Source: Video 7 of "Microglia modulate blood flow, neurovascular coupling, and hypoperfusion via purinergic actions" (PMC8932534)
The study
The authors image microglia, the brain's resident immune cells, in the cerebral cortex of living anaesthetised mice, and examine their relation to blood vessels and blood flow. One challenge is hypercapnia: the mouse inhales 10% CO2 with normal oxygen, which widens brain vessels.

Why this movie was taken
It follows individual microglial processes near a vessel before and during hypercapnia. Tamoxifen-induced CX3CR1-CreERT2 mice express the calcium sensor GCaMP5g (written CGaMP5g in the paper; green, brighter when calcium rises) and tdTomato in microglia; only green is evident in the frames supplied. Two-photon resonant imaging, about 31 Hz acquisition; single panel, labelled "Baseline" then "Hypercapnia". "a" marks the arterial segment on the left. The printed clock reads 00:00 sec in the first frame and 59:51 sec in the last, probably seconds and hundredths; it may restart at hypercapnia, so total duration is unsure. No scale bar is visible.

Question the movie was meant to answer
How does the calcium signal in microglial processes near the vessel compare between baseline and hypercapnia, and where and when does any difference appear?

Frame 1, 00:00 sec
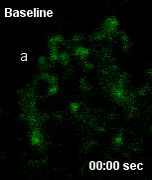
Microglia are seen here beside a cortical artery, and their fine processes normally extend and retract continually, touching neurons, astrocytes and vessel walls. They sense ATP and its breakdown products, partly through P2Y12 receptors. In other work, such purinergic signals can raise calcium inside microglia by releasing it from stores and admitting it across the membrane, although at rest these cells usually show few calcium events. Inhaled CO2 will acidify the tissue and relax arterial smooth muscle, widening the vessel. The experiment asks whether processes near that vessel change their calcium as this happens, perhaps in response to mediators from vascular cells or astrocytes, to the acidity itself or to wall movement.

At this baseline moment the GCaMP5g signal is weak and patchy. Faint, broken strands outline a branching arbor around dark gaps, probably occupied by unlabelled cells and neuropil, and the artery beside it is also dark. A few spots stand out, some near the arterial side and others well away from it, so the stronger signal is not confined to the vessel. These spots may be local calcium elevations or simply thicker or better-focused parts of processes holding more sensor; one frame cannot separate these. No cell body is clearly identifiable, so the frame mainly sets a reference for later change.

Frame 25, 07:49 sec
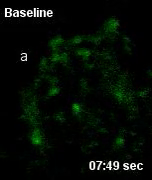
The microglial processes show no calcium flare or spreading wave in this stretch of baseline; instead the arbor loses signal unevenly. Its total GCaMP5g signal falls by about a fifth, most in the pieces just inside the upper artery side, at the outermost tip and in the diffuse distant patch. The central spot and the lowest artery-side piece hold, and a small mid-artery piece gains a little. Bleaching alone should dim them all alike, so slow focus drift fits better, or calcium settling from a rise before the recording began.

Most bright spots persist in nearly the same arrangement, which favours thicker, sensor-rich or better-focused pieces of process over brief transients. If the clock reads seconds, though, under eight have passed, and microglial calcium events average about 25 s in other work with GCaMP5G (PMC4424843), so a sustained elevation in some spots remains possible. Each displayed frame also appears to blend about 8 s of recording, so a short event would show only as a low, slow ramp. Without the tdTomato reference, calcium and focus cannot be fully separated here.

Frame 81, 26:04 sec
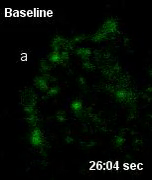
Without any CO2, the microglial processes beside the artery are changing slowly and locally, and nothing here resembles a calcium wave spreading along the arbor. Two artery-side pieces gain GCaMP5g signal gradually and stay bright, while a neighbouring branch end fades. Farther along the artery side, a diffuse strand thins and breaks into beads. Away from the vessel, the strand below the outermost tip thickens, the central spot persists and another distant spot dims.

Because neighbours change in opposite directions, bleaching or a uniform shift in brightness fits poorly. Sustained local calcium rises, sensor-filled processes extending and retracting, or slight tilt through the focal plane remain possible. Timing bears on this: the clock's steps fit base 60 rather than hundredths, with about a third of a second per frame, and the study's companion vessel movie uses a 60 s baseline. The clock is therefore best read as seconds and sixtieths, so about 18 s passed. That is short for much process remodelling and makes a slow calcium rise or focus change likelier, with the display's averaging making any rise look more gradual than it was.

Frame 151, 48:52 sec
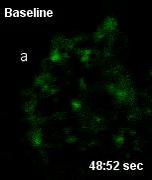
The microglial arbor keeps changing piece by piece at baseline, and its clearest gain is not at the artery's edge. Two dim patches of process just inside the arbor condense into one compact, brighter piece, with the GCaMP5g signal climbing stepwise only in the later part of the interval and still high at the end. A small piece along the inner side farthest from the outermost tip fades, then returns brighter.

Along the artery, the upper spot dips and recovers, while a neighbouring pair of pieces blurs together and the lowest piece dims. The bridge to the outermost tip also breaks up. A slow, local calcium rise fits the late brightening, but the change in shape also suggests process movement or focal drift.

The clock's frame spacing, about a third of a second if its last field counts sixtieths, would match averaging ten 31 Hz frames, so seconds now seem likelier. That leaves little time for extensive remodelling. Hypercapnia must therefore exceed this spontaneous variation.

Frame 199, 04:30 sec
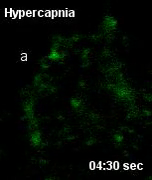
The microglial processes enter hypercapnia without an abrupt calcium response: no GCaMP5g flare or spreading wave follows the label change. The same arbor carries across it, and the clock rolls past 60 with its usual frame step, so the recording looks continuous, or nearly so. If this is the start of CO2 inhalation and the clock reads seconds, only about four have passed. Blood and tissue CO2 would still be rising, and arterial relaxation usually takes longer, so a delayed response remains open.

The compact inner piece that brightened earlier begins dimming late in baseline and keeps fading, so hypercapnia cannot have started its decline. Along the artery, the upper spot stays strong, while the lower strand fills in toward its end, also beginning before CO2. The bridge to the outermost tip re-forms, then thins again. Faint pieces appear on the side away from the artery. These mixed changes still resemble baseline variation, and the slight common shift of spots suggests tissue movement rather than wall dilation.

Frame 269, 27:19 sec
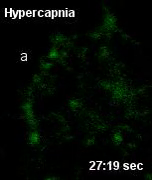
The microglial processes stay without a broad calcium response about 23 seconds further into the hypercapnia segment: the GCaMP5g signal rises in some pieces, falls in others, and no wave links them. Along the artery, the upper spot loses some strength while the small piece beside it brightens from mid-interval. The lower strand draws into a narrower, more continuous line and its end stays bright. Away from the vessel, one spot gradually becomes rounder and stronger, whereas two small inner pieces fade.

The outermost tip changes shape most, stretching outward as its compact signal spreads and dims; late on, a faint strand appears beside it. A process extending or tilting into focus explains this better than a calcium rise.

The artery-side pieces shift slightly toward the vessel, as does the central spot, so these frames give no sign of a widening wall pushing processes inward. The response may be delayed, or CO2 may not raise calcium in these processes; so far, the changes do not clearly exceed baseline variation.

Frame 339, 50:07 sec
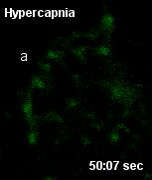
The microglial processes still show no arbor-wide calcium response about 50 seconds into the hypercapnia label, if the clock reads seconds, but several local changes build up gradually. The clearest is just inside the outermost tip, where a faint piece gains GCaMP5g signal and ends compact and bright; a second piece appears between it and the artery in the later part. Along the artery, a mid-level piece thickens and brightens, while the uppermost patch fades late and the lowest piece dims by about a third below a persisting strand.

Deeper in the arbor, the central spot and diffuse patch weaken, and the strong distant spot dims late. Slow local calcium rises could explain the gains, but opposite changes and new shapes also suit a tilting focal plane or moving processes. The dimming need not be calcium: in the study's vessel movie, microglia filled with plain GFP also lost signal as the vessel widened under CO2. The outermost tip rounds up again and its side strand disappears, so its earlier stretching was reversible and weakly supports growth. Artery-side and distant pieces share a slight shift, leaving wall dilation undetected here.

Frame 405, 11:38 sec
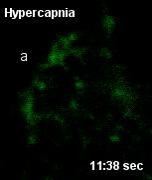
The microglia now show their first coordinated calcium-like response, starting in the processes beside the upper artery about 71 seconds into the hypercapnia label if the clock reads seconds. The artery-side piece there first enlarges and gains GCaMP5g signal gradually. Then, at 11:18, it jumps together with the strand toward the outermost tip, a short inward branch and the small piece below it; the mid-artery strand starts one frame, or about 0.3 s, later. Each displayed frame blends about 8 s, so even this modest visible step implies a several-fold underlying rise, and the true onset could be a few seconds off.

Before the jump, the outermost tip, the piece just inside it and the lowest artery-side piece had been dimming, and a small interior piece had been brightening slowly. The arbor keeps its pattern while the signal steps up, so a calcium rise fits better than whole-field focus drift, though local movement remains possible without tdTomato. By this delay the vessel in the study's control vessel movie was about 40% wider, so wall stretch or purinergic signals from vascular cells or astrocytes could be the trigger. That is a guess, and one event cannot tie it to CO2.

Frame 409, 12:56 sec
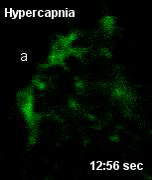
The calcium-like response now spreads through most of the microglial arbor, strongest along its arterial side. Over about 1.3 seconds, the mid-artery strand's GCaMP5g signal more than doubles and fills in toward the lowest piece, while the small piece above it and the upper branch also climb. The outermost tip, the link below the strand and the lowest piece start about 0.3 s after the strand, and the lower tail and the diffuse patch about 0.3 s later still. Along the artery the rise therefore steps from the upper branch downward in about a second, as a rise travelling through a process, or a cue moving along the wall, would do.

The central spots gain too, from a low level, so the response is not confined to the vessel. The small distant spot does not change, which argues against a general gain in brightness or a jump to another focal plane. The strand's inner edge stays nearly fixed while its signal broadens toward the artery. Rising calcium may be revealing thin, previously undetectable process near the wall, though movement into focus could look similar; a dilating wall pushing inward fits poorly. The vessel-side bias is compatible with a perivascular, perhaps purinergic, cue without proving a link to hypercapnia.

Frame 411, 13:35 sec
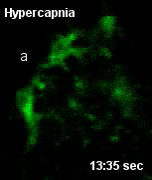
The calcium-like response is still climbing fast across the microglial arbor, with no plateau yet. Over about 0.65 seconds, the mid-artery strand's GCaMP5g signal rises by about a quarter, and the link to the lowest artery-side piece by a third as a faint tail appears beyond it. The outermost tip also gains about 30% and the outer part of the upper branch about 20%. Only the upper branch's core slows, gaining under 10%. The first region to rise is thus the first to slacken, which suggests that its calcium has already passed its maximum, since each displayed frame adds only a little new recording to an average of about 8 s.

The outlines barely change, so rapid process growth is unlikely; store release or calcium entry into existing processes probably explains the rise. Away from the artery, the diffuse patch brightens by about a quarter and the central spots by about 15%, while the small distant spot stays level. The response is therefore strongest near the vessel but reaches well beyond it.

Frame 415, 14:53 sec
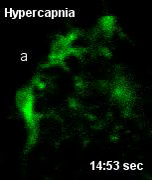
The calcium-like response keeps building across the microglial arbor, most in the lower artery-side process. Over about 1.3 seconds, the mid-artery strand's GCaMP5g-bright core gains more than a quarter and lengthens downward, until parts of it reach the display's ceiling. The link below it fills in, making one continuous process with the lowest piece and its tail. The upper branch gains only about 13 to 20%, and each new frame adds less to it than at its onset, which supports a lag of about a second along the wall.

The rise also reaches beyond the vessel: the diffuse patch and the outermost tip each gain about a third, the tip's faint side strand returns and the central spots climb by about 15%. The distant small spot hardly changes, arguing against a uniform gain. Calcium entry or store release probably drives the increase, with the sensor revealing thin process already present; growth this fast is unlikely, but local movement remains possible. The strand's straight artery-side edge may be a compression effect, so it cannot locate the wall.

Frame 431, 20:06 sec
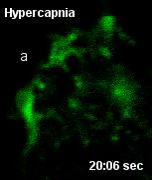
The artery-side microglial processes have probably already lost most of their raised calcium, although the displayed signal stays high. Each frame blends about 8 s of recording, so a short burst keeps the picture bright until it leaves that average. After the first moments of this interval, the mid-artery strand's GCaMP5g signal barely gains, so the newly recorded signal must be back near its level before the burst. The strong phase in the strand therefore lasted only about 4 s. The upper branch's core and the central spots gain somewhat more before the end, so weaker calcium activity probably lingers there for a few further seconds.

The upper branch and the small piece below it begin to dim from 19:07, about 8 s after they rose, and the strand follows slightly later. This repeats the onset order because the burst is leaving the average, so it does not show calcium being pumped out at that moment. The piece just inside the outermost tip becomes brighter, the tip's side strand clearer and the diffuse patch gains further. At about 4 s, the burst is much shorter than the roughly 25 s events reported with GCaMP5G in mouse cortex (PMC4424843). A brief local tissue movement under CO2 therefore stays an alternative, although the unchanged distant spot makes a whole-field shift unlikely.

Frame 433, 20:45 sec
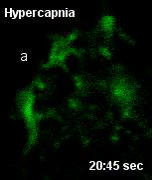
The artery-side microglial processes dim quickly in the display as their brief calcium burst drops out of the average. Over about 0.65 seconds, the mid-artery strand and the small piece above it each lose about a fifth of their GCaMP5g signal, and the upper branch's outer end and its thin inward extension lose more than a quarter. The most affected parts are those that led the rise, about 8 s before, which is the length of recording each frame blends. The underlying calcium had therefore probably fallen several seconds earlier, and the speed seen here cannot be read as the rate of pumping.

The strand keeps its outline and its link to the lower tail, so falling signal fits better than retraction. The diffuse patch and central spots lose only about a tenth: the patch joined late, and the central spots rose less and held weak activity longer. That difference, with no change in the small distant spot, argues against a general brightness loss. CO2 continues under the label, so the burst ended without CO2 being withdrawn.

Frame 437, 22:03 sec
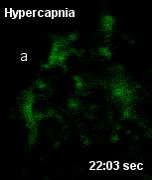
The microglial processes along the artery lose most of their displayed calcium-like signal as the burst's later seconds leave the average. Over about 1.3 seconds, the mid-artery strand loses nearly half its GCaMP5g signal. The broad, faint signal on its artery side shrinks back toward the core, and the lower tail nearly disappears, while the inner edge stays almost fixed. These are the parts that filled in during the rise, which fits thin process dropping below detection as calcium falls better than retraction.

The upper branch, outermost tip and its side strand fade as well, so the decline spans the artery side and beyond. The diffuse patch loses about a quarter and the central spots up to a fifth, in keeping with their smaller or longer share in the burst, while the small distant spot dims less in absolute terms. Because the display blends about 8 s, the bright picture outlasted a strong phase of only about 4 s. Calcium that simply tracked CO2 would have stayed up while the hypercapnia label continues; this is a transient event, ended by less entry or release and by pumping at a rate these frames cannot give.

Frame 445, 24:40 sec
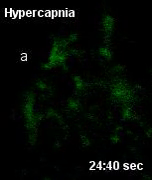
The microglial processes along the artery return close to their state before the burst, and the displayed fall slows. Over about 2.6 seconds, the mid-artery strand loses most of its remaining extra GCaMP5g brightness in the first second, then dims only gradually, and the inward side branch loses its visible link to it. The quick part is the end of the strong burst leaving the roughly 8 s average, so it does not measure how fast the cell clears calcium.

The slower part is more informative. The upper branch thins around a core that still stands out and is now brighter than the strand. Since it rose first, its slower fade means that weaker calcium activity outlasted the burst there by a few seconds. Clearance or continued entry therefore probably differs from one process to another. The outermost tip narrows and its side strand almost vanishes.

The central spots lose about a fifth and the diffuse patch about a third, as expected for regions that had joined the rise, while the small distant spot hardly changes. Falling calcium still fits better than general dimming, although a small focus tilt cannot be excluded without tdTomato.

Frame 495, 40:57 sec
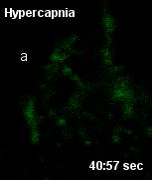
The microglial processes beside the upper artery finish most of their recovery, and the arbor returns to slow, piecemeal change about 101 seconds into the hypercapnia label, if the clock reads seconds. Over some 16 seconds, the upper branch shrinks to a small GCaMP5g-bright core with a faint strand, and the small piece between it and the lower strand almost disappears. The lower strand narrows but keeps its core, and its end brightens late, so calcium there may be rising again or process may be returning to focus.

Deeper in, a faint chain emerges late between the upper branch and the upper central spot, and a new interior spot gradually strengthens. The distant pieces join into a more continuous line toward the diffuse patch. Both central spots blur or fade, back to or below their level before the burst, so this interval cannot be read as calcium alone. Tilting focus or local process movement probably contributes. The burst has not recurred although CO2 continues, which supports a transient response.

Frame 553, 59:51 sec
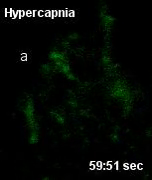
The microglial processes end the recording about 120 seconds into the hypercapnia label, if the clock reads seconds, without repeating the artery-side calcium burst. Instead, one local connection builds slowly: over roughly the first 10 to 13 seconds, the upper branch's GCaMP5g-bright core joins the beads running inward from it into one oblique process, which then persists. The far end of that chain fades and the strand toward the outermost tip breaks up, so process movement or focal tilt explains this at least as well as a local calcium rise.

The lower artery-side strand keeps its shape, and its end stays bright. Deeper in, a small spot elongates and brightens, another fades, and a distant one brightens before dimming again.

Across the movie, baseline shows only piecemeal variation, whereas hypercapnia contains one delayed, coordinated and transient rise, strong for about 4 s, reaching most of the arbor and strongest near the artery. CO2-linked vascular or purinergic signals could have triggered it. In other anaesthetised mice only 4% of resting microglia showed a calcium transient in 20 minutes (PMC4424843), so chance coincidence looks unlikely, but a single event in one arbor cannot exclude it or a brief tissue movement.

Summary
Microglial processes touch vessel walls and can sense purinergic and other signals, which raise their internal calcium; here GCaMP5g reports that calcium. The clock is best read as seconds and sixtieths, giving about 60 s of baseline and 120 s of hypercapnia. Each displayed frame appears to blend about 8 s of recording, so brief events look longer and smoother than they were. At baseline (00:00 to about 60 s), the arbor first loses about a fifth of its signal unevenly, then pieces brighten and fade independently. After the label changes at the second-minute 00:16, only piecemeal change and slow overall dimming follow for about 70 seconds. Microglia with plain GFP in the study's vessel movie dim under CO2 too, so focus or displacement probably contributes. At third-minute 11:18, the upper artery-side branch jumps. The mid-artery strand, the lowest piece and the outermost tip, then the lower tail and diffuse patch, join within about a second. The displayed signal peaks near 18:30 and falls from 19:07, but its fall repeats its rise 8 s later. Undoing that blend gives a strong phase of only about 4 s, with weaker signal lingering in the upper branch. Calcium release or entry probably explains the rise; the rate of clearance cannot be read from the display. The burst does not recur by 59:51.

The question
The movie answers this partly. Baseline processes (00:00 to about 60 s) show weak, uncoordinated GCaMP5g changes. Hypercapnia begins the same way (04:30 to 50:07), then about 71 seconds in shows one coordinated, transient rise, clear by 12:56 and displayed at its height until about 19:07. It is strongest in the upper branch and mid-artery strand beside the artery, but nearly all visible pieces gain, including the outermost tip, central spots and diffuse patch; a small distant spot does not. By 24:40 the strand is back near its earlier level. The difference in place and time is therefore visible, but the cause is not settled. There is one event in one arbor, the averaging blurs its timing by several seconds, and no tdTomato or vessel signal is visible to separate calcium from movement. In other anaesthetised mice, microglial events averaged about 25 s, and synchronised ones, seen after added stimulation, often came with brief brain motion (PMC4424843).

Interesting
First, the rise steps down the artery side from the upper branch to the lower tail in about a second, and the upper branch then holds weak signal a few seconds longer than the strand. A rise may travel through the cell, or a cue along the wall. I am moderately sure of the order, less of the cause. Unaveraged 31 Hz imaging with tdTomato ratios, with and without P2Y12 block, would test this.

Second, the mid-artery strand broadens toward the vessel during the burst and narrows again, while its inner edge stays nearly fixed. Thin process beside the wall may become visible only when calcium is high. Confidence is low to moderate; tdTomato with a vessel dye and z-stacks would show whether process is already there.

Third, the burst comes when the vessel in the study's control vessel movie was already about 40% wider, well after dilation began there. If the same holds here, the calcium rise would follow dilation instead of starting it, perhaps through wall stretch. This is a guess across animals; imaging vessel width and microglial calcium together, and CO2 with normal air, would test it.

